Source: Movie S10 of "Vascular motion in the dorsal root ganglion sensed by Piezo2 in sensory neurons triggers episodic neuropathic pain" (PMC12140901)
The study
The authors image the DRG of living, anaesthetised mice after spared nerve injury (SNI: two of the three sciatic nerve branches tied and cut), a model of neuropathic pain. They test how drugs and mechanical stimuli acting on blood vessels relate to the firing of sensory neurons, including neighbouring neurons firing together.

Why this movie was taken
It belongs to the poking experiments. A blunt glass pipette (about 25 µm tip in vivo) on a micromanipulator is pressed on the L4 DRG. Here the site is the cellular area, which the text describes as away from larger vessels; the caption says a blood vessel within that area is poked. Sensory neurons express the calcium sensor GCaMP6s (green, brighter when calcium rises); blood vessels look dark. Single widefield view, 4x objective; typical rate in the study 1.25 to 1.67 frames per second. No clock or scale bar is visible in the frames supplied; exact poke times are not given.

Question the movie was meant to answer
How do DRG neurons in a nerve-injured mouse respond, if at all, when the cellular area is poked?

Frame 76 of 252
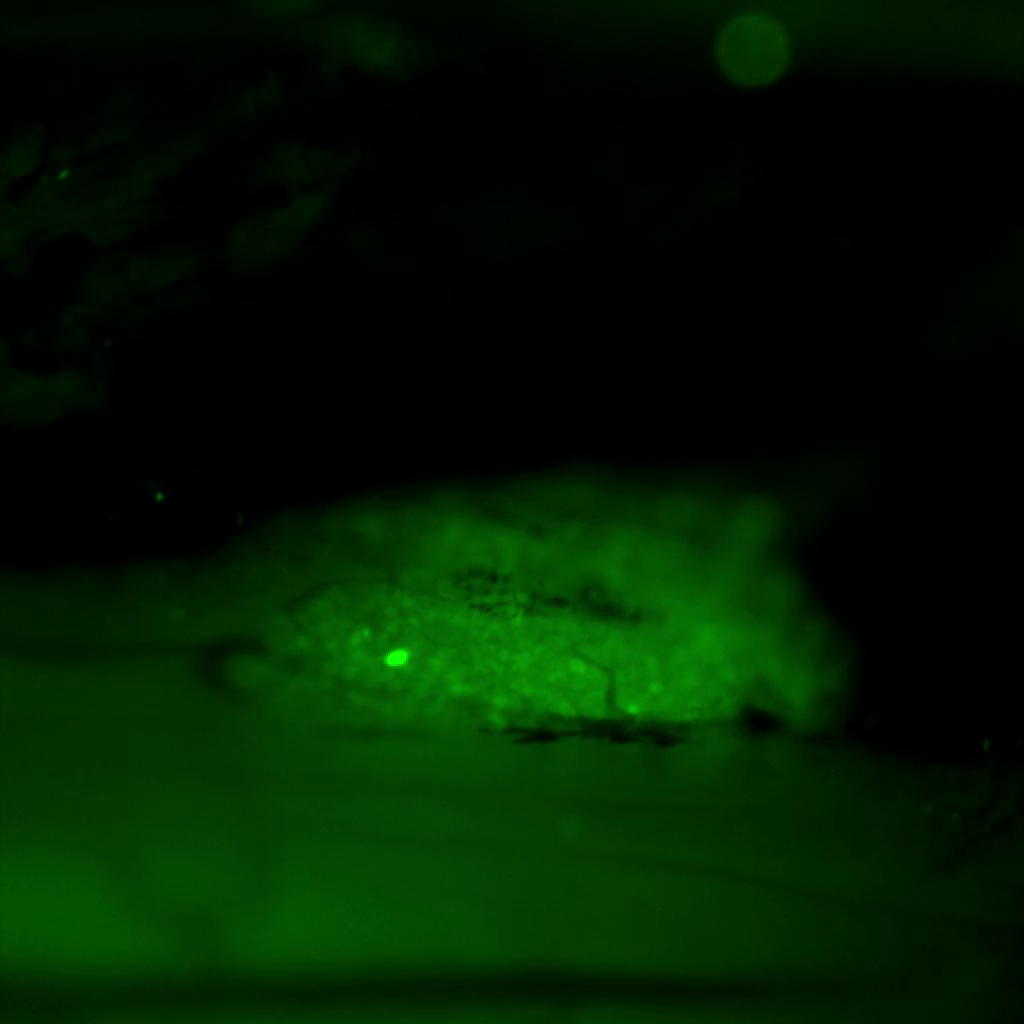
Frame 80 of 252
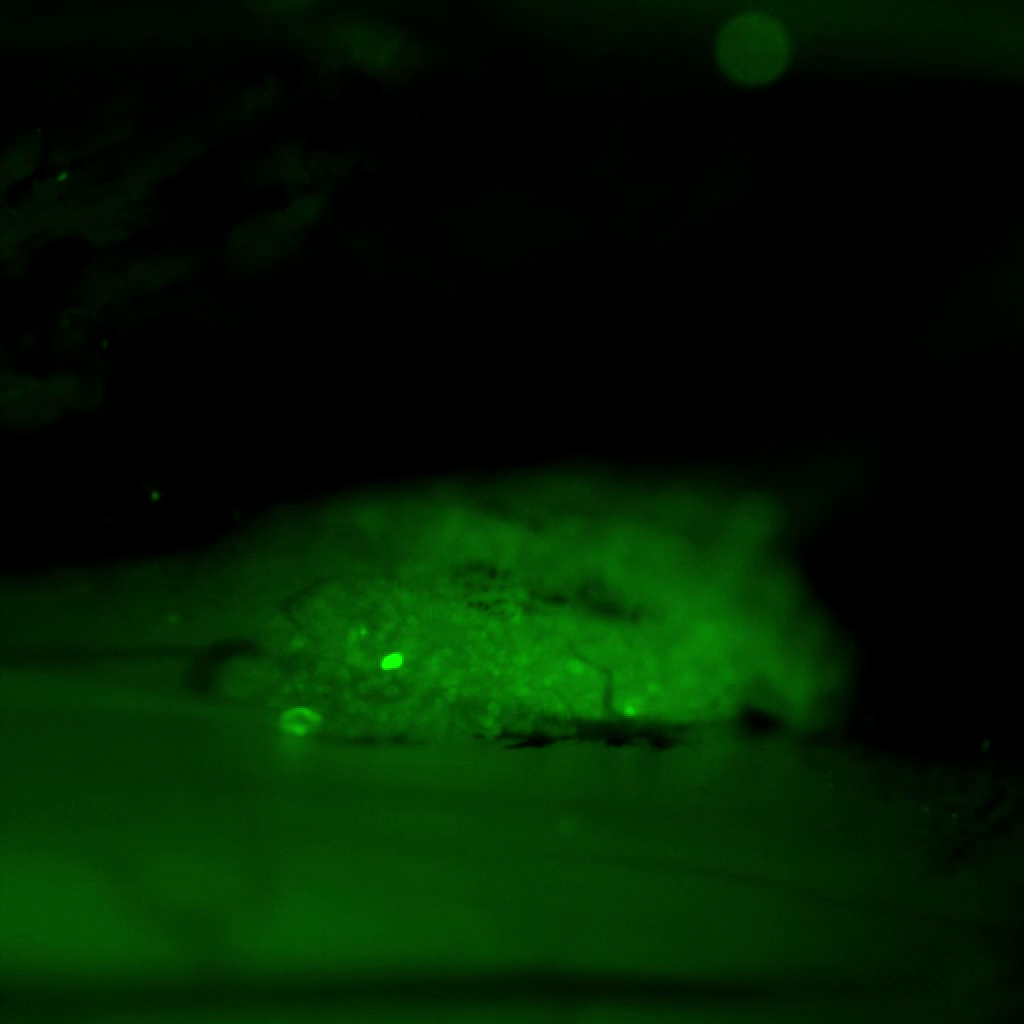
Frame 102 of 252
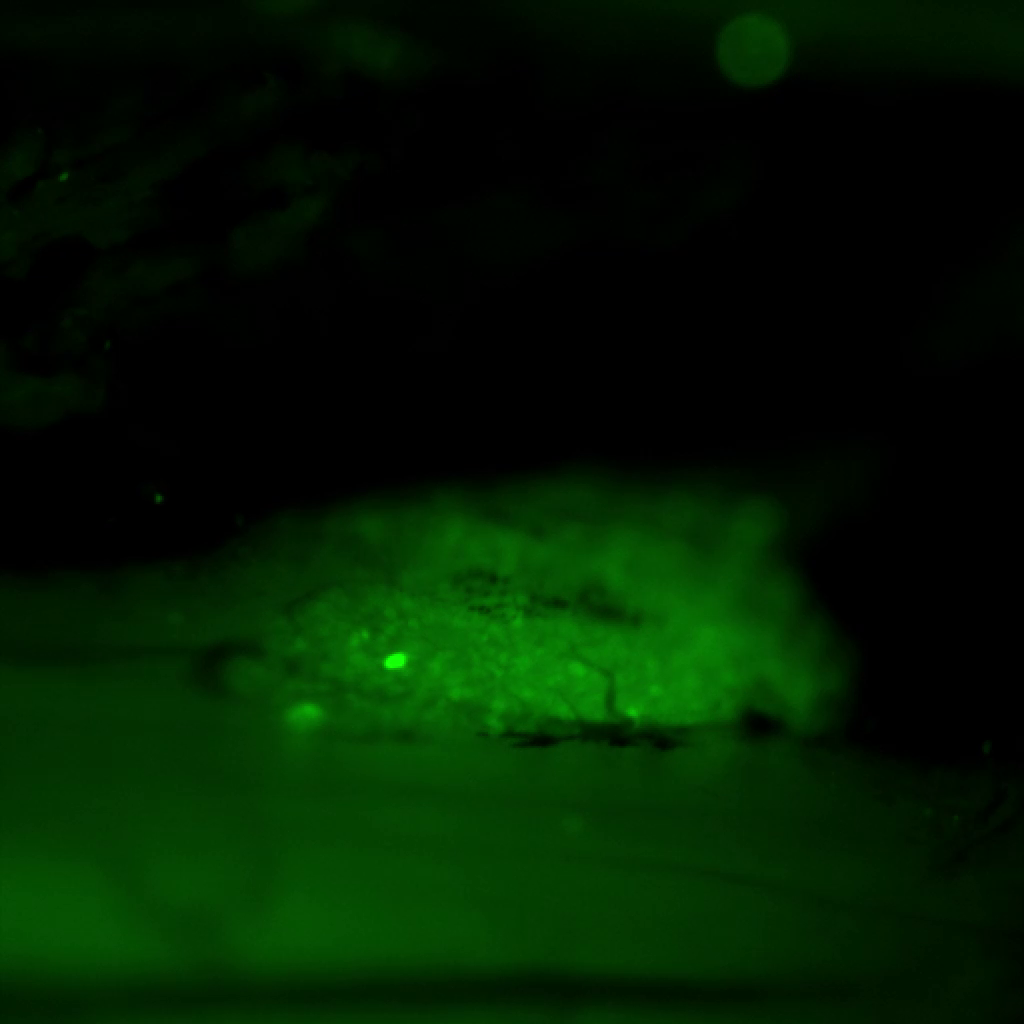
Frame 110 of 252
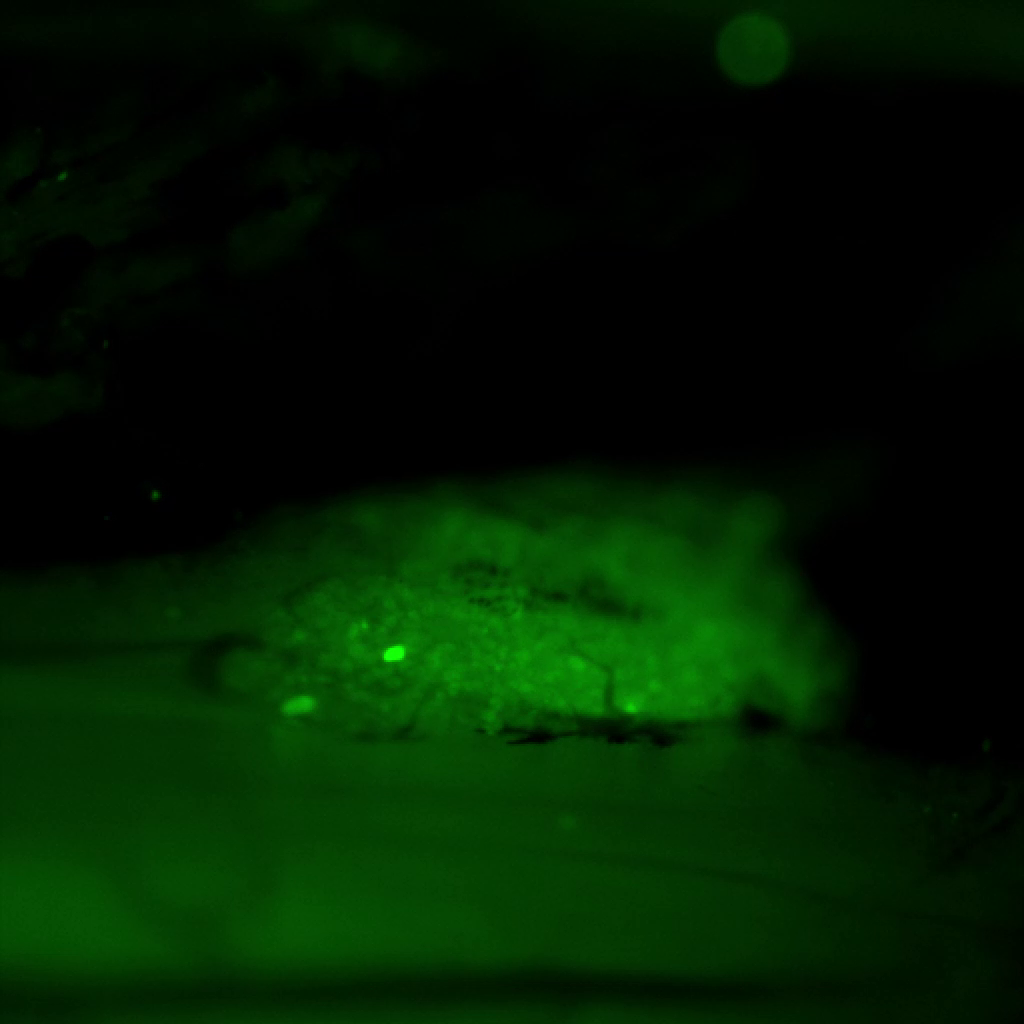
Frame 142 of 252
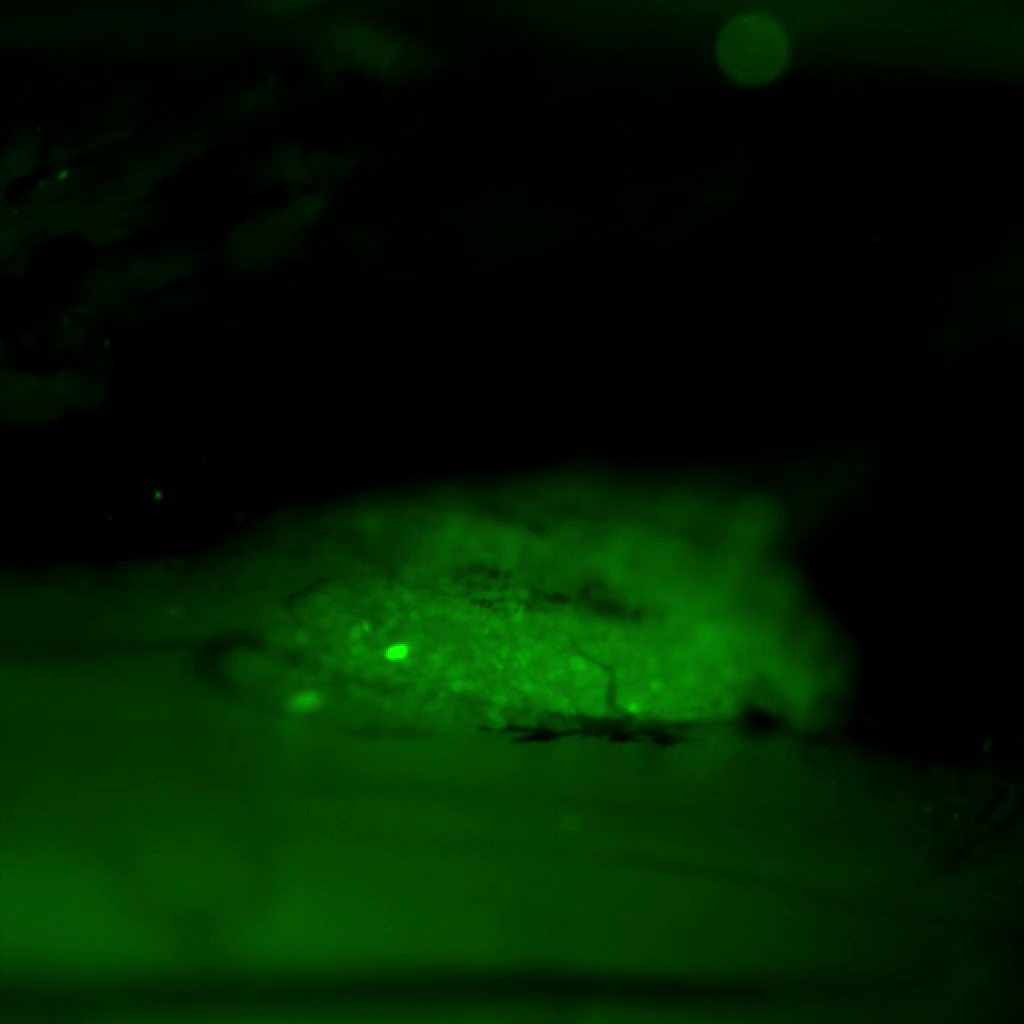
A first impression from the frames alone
One neuron switches to a long-lasting high GCaMP6s state at the point and moment of contact. Seen: the soma is invisible at frame 76, faint at 79 and bright at 80, while the glass shaft ends beside it. It then stays bright to the end, long after the tip has gone elsewhere. Focus alone is a poor explanation: around frame 8 the out-of-ganglion reference spot is about as small as at frames 151 to 165, so the focal depth is similar, yet the edge is blank at 8 and holds a crisp bright cell at 151 to 165. Inference: direct pressure drove calcium up and it did not recover. Possible causes are prolonged afterdischarge in an injured afferent, calcium entry through a damaged membrane, or a bright cell rolled out from under the margin. A deep bright cell would normally give some blurred widefield glow beforehand, and none is evident.

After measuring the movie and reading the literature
Poked neuron lights up and stays lit
In one movie, one neuron beside a glass tip pressing the edge of a nerve-injured sensory ganglion lit up within about three frames and was still bright at the end, an event the paper counts as single-neuron firing but which may partly reflect a neuron hurt by the poke.

Limits first: this is one neuron in one movie, with no calcium-insensitive colour and no damage dye, so calcium and cause are inferred.

A blunt pipette touches the margin of a nerve-injured ganglion and a neuron beside the tip becomes bright. After aligning the tissue its signal is zero through frame 78, then 13, 50, 66 and 70 at frames 79-82, while the mean light of adjacent neurons is flat. It switched on in one of five episodes of tissue displacement and is still bright at the end.

Was it merely hidden? Pressing moves the margin and sharpens neighbours in the same frames. But at matched focus and position the core is twice as bright as before, 70.5 against 139.8, and less than 2% of its later light can be found in frames 9-14 for blur up to 8 px. Frames 50-71 are less clean (7% at 8 px), and a much deeper cell cannot be excluded. Direct activation is likely, not proven.

It is not a perfectly flat state. Light falls from 63,000 to 45,000 units while the press is held, to 40,000 after, then stays at 35,000-44,000 for over 120 frames. During the press the cell is a ring around a dark nucleus; afterwards it is filled and half as large. The surrounding cells keep the same pattern (correlation 0.93), so focus of the tissue does not explain this. Filled GCaMP with calcium load is described in traumatised slice neurons, which makes local injury my first choice for the failure to recover, at about 45%. Against it, the change comes as pressure is released and the cell shifts about 9 px relative to neighbours, so un-flattening or turning could produce it. Prolonged firing, or renewal by the shaft's return at about 110-120 and 152-154, remain open.

No other movie clearly repeats it. In uninjured S9 a test that finds this cell at 49 finds nothing above 12.5. In S8, 46 vessel-poke cells keep a median 23% of peak, but some stay above half for up to 145 frames, so length alone is not exceptional. In S12 the neuron by the pipette recovers twice and is bright again at the end.

The paper cites this movie for single-neuron firing, at similar rates in injured (38.6%) and normal (33.6%) mice. The event is therefore known. Figure 5, the supplement and Figure S5 show no trace of a single poked neuron or comment on damage. What remains new is the persistence and changed appearance of one cell: a caution, not a finding about injured ganglia. A red reference, a damage dye and longer follow-up would settle it.

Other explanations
1. Prolonged discharge of an injured afferent (about 25%). For: SNI ganglion, slow GCaMP6s, paper calls it firing; light declines partly; S8 cells stay up to 145 frames above half. Against: near-flat plateau from frame 107; most S8 cells fall back, though that movie is losing focus by 320.
2. Ordinary slow response renewed by later contacts (about 15%). For: shaft near again at 110-120 and 152-154; small bump at 168-187. Against: light does not fall and rise with contacts and remains with the shaft elsewhere.
3. Bright cell uncovered or rolled out (about 12%). For: margin moves about 15 px, focus improves at 79-81, cell shifts relative to neighbours; weak residual (0.07-0.15) in frames 50-71 at blur 8-12 px. Against: cell lies inside the same registered margin; under 2% in frames 9-14 up to 8 px.
4. Glass reflection or compression (under 3%). Against: persists after the glass leaves, has a nucleus, moves with tissue.

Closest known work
Nearest: PMC12140901 (source; keyword passages, Figure 5, supplement opened). Same: single-neuron response to a cellular poke, this very movie. Left as new: its persistence and ring-to-filled change, in one cell.
PMC11232372 (opened, passages): traumatised neonatal slice neurons become GCaMP6s-filled with lasting calcium load. Same: filled, persistent signal after mechanical trauma. Differs: cortex, slice, slower, death dye used.
PMC1563451 (opened, passages): a glass probe on cultured rat DRG somata evokes current in 98% of cells. Same: soma pressure excites DRG neurons. Differs: inactivates in milliseconds.
PMC5106201, PMC6625980 (search openings only): in vivo DRG GCaMP imaging, not ganglion poking.

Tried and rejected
Saturation: no. Focus alone: matched epochs differ twofold. Earlier blurred glow: under 2% in frames 9-14 to 8 px, less clean in 50-71. General brightening: neighbours flat. Loss of focus as cause of filling: neighbour pattern kept at 0.93. First S9 search was dominated by focus and was replaced by the early/late test. A brighter cell at (320,680) in frames 21-45 is a different cell and may be focus. Two literature searches found nothing closer.

